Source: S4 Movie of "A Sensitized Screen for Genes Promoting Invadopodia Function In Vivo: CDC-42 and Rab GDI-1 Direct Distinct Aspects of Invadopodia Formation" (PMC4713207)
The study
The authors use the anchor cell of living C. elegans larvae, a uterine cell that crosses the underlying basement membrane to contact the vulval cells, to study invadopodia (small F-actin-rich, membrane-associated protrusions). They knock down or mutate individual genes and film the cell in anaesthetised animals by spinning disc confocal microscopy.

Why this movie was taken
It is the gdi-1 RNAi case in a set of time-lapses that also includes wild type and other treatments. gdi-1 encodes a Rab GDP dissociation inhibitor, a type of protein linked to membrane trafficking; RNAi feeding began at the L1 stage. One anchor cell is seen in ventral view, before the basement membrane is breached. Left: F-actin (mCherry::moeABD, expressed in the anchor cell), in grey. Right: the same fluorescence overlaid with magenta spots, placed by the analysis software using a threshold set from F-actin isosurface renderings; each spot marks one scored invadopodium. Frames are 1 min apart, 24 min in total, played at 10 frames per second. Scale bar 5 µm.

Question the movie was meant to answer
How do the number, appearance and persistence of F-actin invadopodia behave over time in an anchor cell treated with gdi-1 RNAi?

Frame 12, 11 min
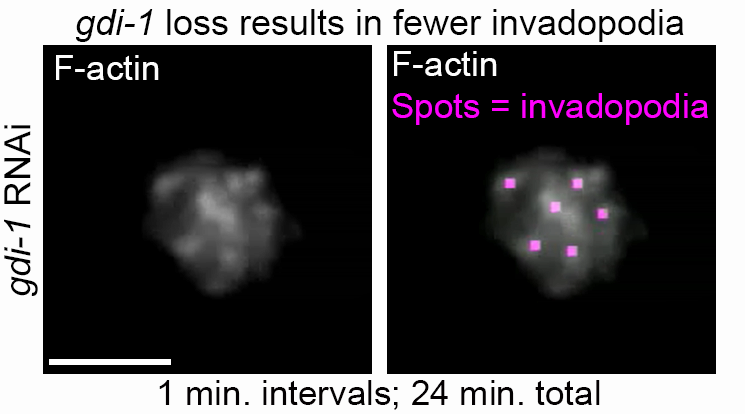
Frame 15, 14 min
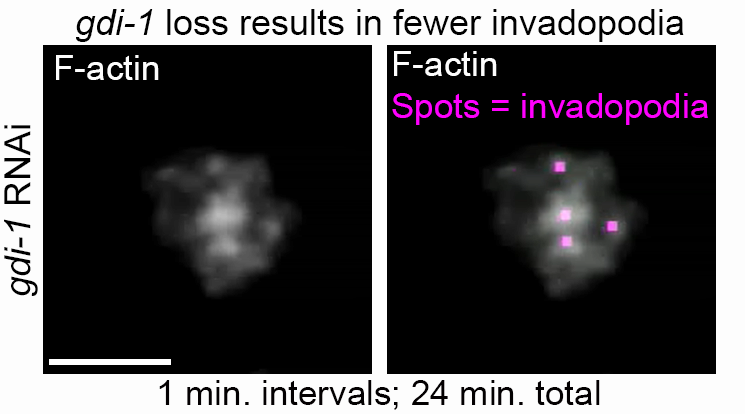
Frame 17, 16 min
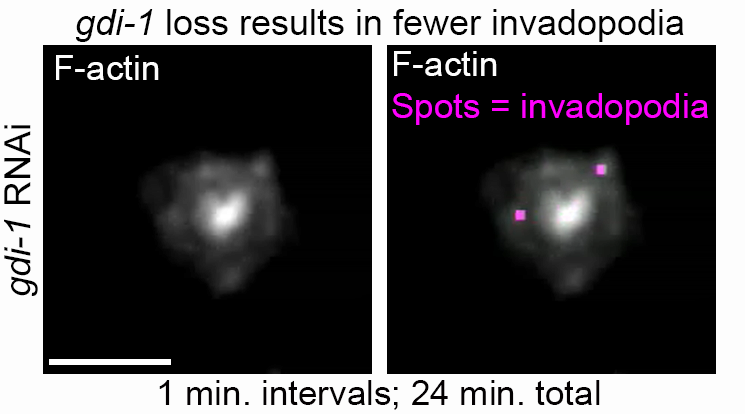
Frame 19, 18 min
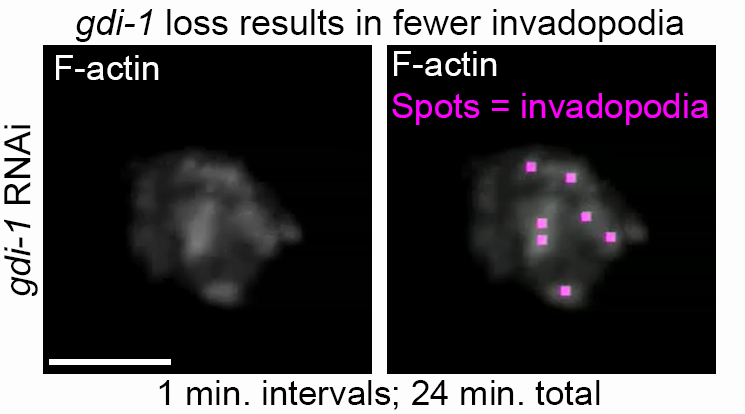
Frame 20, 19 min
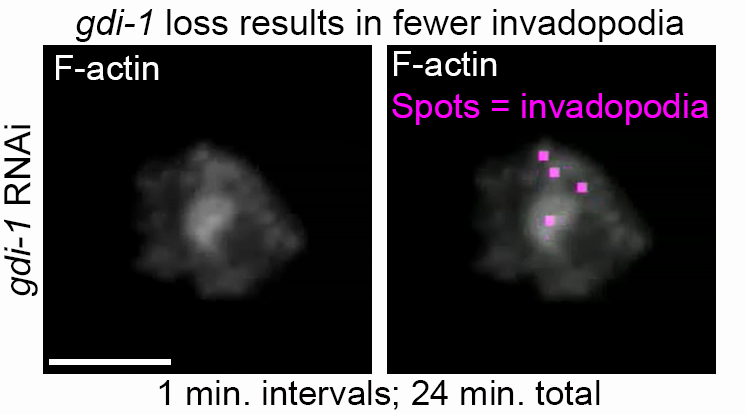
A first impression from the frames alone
Invadopodia move from one side of the invasive face to the other midway through the movie. Seen in frames: by rough reading of spot positions, about 19 of 66 scored sites from 0 to 12 min lie in the third of the face opposite the lateral tip. From 14 to 24 min only 1-2 of 49 do. The third on the tip side rises from about 7 of 66 to about 17 of 49. Dim F-actin stays visible on the abandoned side, so the membrane is still there. The earlier notes follow the count and the central focus but miss this redistribution, which happens while the mean count barely changes. Inference: initiation is spatially biased, and the bias can reverse in about 10 min, perhaps because the landing zone for recycled membrane or a CDC-42/UNC-40-type polarity domain moves. Alternatives are a slow tilt of the face relative to the focal plane, or drift. The 0.7 µm shift of the face at 17-18 min goes toward the depleted side, so it would hide the bias rather than create it.

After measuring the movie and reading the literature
Invasive spots thin on one side; cause unsettled
In one filmed worm cell, the spots scored as invasive protrusions become rarer on one side and commoner on the other halfway through. No single protrusion is seen to cross, and too few protrusions are involved to tell a real switch from chance turnover.

First, what could not be shown. The proposed reversal of where invadopodia start needs births to change sides, and births do not do so significantly (p = 0.08-0.15 on the named axis, 0.19-0.20 in any direction). A tilt of the face could not be tested without z-stacks, and there is no second ventral gdi-1 movie.

The anchor cell presses actin-rich invadopodia against the basement membrane. In this one gdi-1 RNAi cell, scored sites do redistribute. The third opposite the pointed tip holds 23 of 66 sites at 0-12 min and 4-5 of 49 at 14-24 min; the tip-side third goes from 7-9 to 16-19. The first reader's direction is right, but depletion is overstated: that side is nearly empty only at 14-21 min, and spots return. Four coordinate systems agree, so drift is excluded. "Move" is wrong: 0 of 48-56 tracks cross from one outer third to the other.

How strong is it? Invadopodia last several frames, so the 23 sites come from about eight or nine left-born tracks. With whole tracks as the unit, the test on the named axis and split gives p = 0.018; allowing for the choice of axis and time gives 0.09. The three control movies give 0.50-0.77 in that scan, so 0 of 3 show a switch. Frame-based scans had called changes in all three, so they should not be trusted.

Why might spots be lost? F-actin on the depleted side dims from 84 to 46 units, and the balance tips by 6-9 min, before the spots go. My peak finder recovers about 90% of scored spots; it sees the side change with an absolute intensity cut (p = 0.04) but not with local contrast (p = 1.0). That suggested dimming below a threshold. A direct test went against this as a full account: at matched peak brightness and contrast, late left peaks are still less often scored (p = 0.011-0.018, peaks treated as independent). Those peaks may lie outside the scored volume, which would favour tilt, or reflect real biology. Local sharpness does not fall, but the recording jumps at 17-18 min. Wild type has a larger F-actin drift without a detectable spot switch.

I favour chance turnover among few long-lived invadopodia (about 60%), over a real regional change (22%) and tilt (17%). No molecular cause was tested.

The source paper reports number, size, rate, lifetime and apical-basal polarity, not side. The likely nearest relative, oscillatory UNC-40 clustering, could not be opened. What is left as new is one unreplicated redistribution.

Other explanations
1. A real regional change in where bright F-actin and new invadopodia arise (about 22%).
For: track test p = 0.018 on the named axis; the F-actin balance tips by 6-9 min, before left spots are lost; side-by-time effect survives intensity control.
Against: births p = 0.08-0.20; no effect in local-contrast peaks; the left-right F-actin change is smaller than in wild type, where no spot switch is detected.

2. Tilt or focus change, including left peaks leaving the scored volume (about 17%).
For: the left dims steadily; peaks there remain visible but unscored at matched brightness; the recording jumps at 17-18 min (frame difference 7.1 against about 4; mean 61 to 51; area 14,465 to 16,799).
Against: gradient/intensity on the left does not fall (0.034 to 0.039-0.042), and the left is already nearly empty from 14 min. No z-stack, so it cannot be excluded.

3. Drift (under 1%): survives four coordinate systems.

4. A moving CDC-42, UNC-40 or recycled-membrane domain: untested, no marker in this movie. In lateral movies, basal PI(4,5)P2 right-minus-left drifts +0.07 to +0.02 in gdi-1 and +0.08 to +0.03 in wild type.

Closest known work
Nearest opened: PMC4713207 (source; passages). Same: fewer, larger, longer-lived invadopodia after gdi-1 RNAi, and invadopodial membrane mis-sent to apical and lateral membrane. Different: no change of side within the invasive face in what I read. Left as new: only the within-face redistribution in this one cell.

PMC7815685 (review; passages). Same cell; UNC-40 and netrin orient F-actin. Different: no side-to-side switch of invadopodia in the passages seen. It cites Wang 2014b by title.

PMC4151141 (Wang 2014b, oscillatory UNC-40 clustering; not openable). Possibly the nearest dynamic, known to me only by title and memory: a lead, not a test. PMC3691461 and PMC3941053 not openable. PMC10006204 (abstract opening only): invadopodia turnover in melanoma, not side switching. With these unread, absence from print is weakly established.

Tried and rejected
Drift: rejected. Frame-shuffled p values: too optimistic, because spots persist. Individual invadopodia travelling across: no crossing track. Plain defocus of the left: sharpness does not fall. My earlier claim that dimming plus threshold suffices: went against me in the intensity-controlled test and is withdrawn as a full explanation. A gdi-1-specific counterpart in lateral PI(4,5)P2: drifts equally in wild type. One detector script failed part way on a formatting error and was rerun.

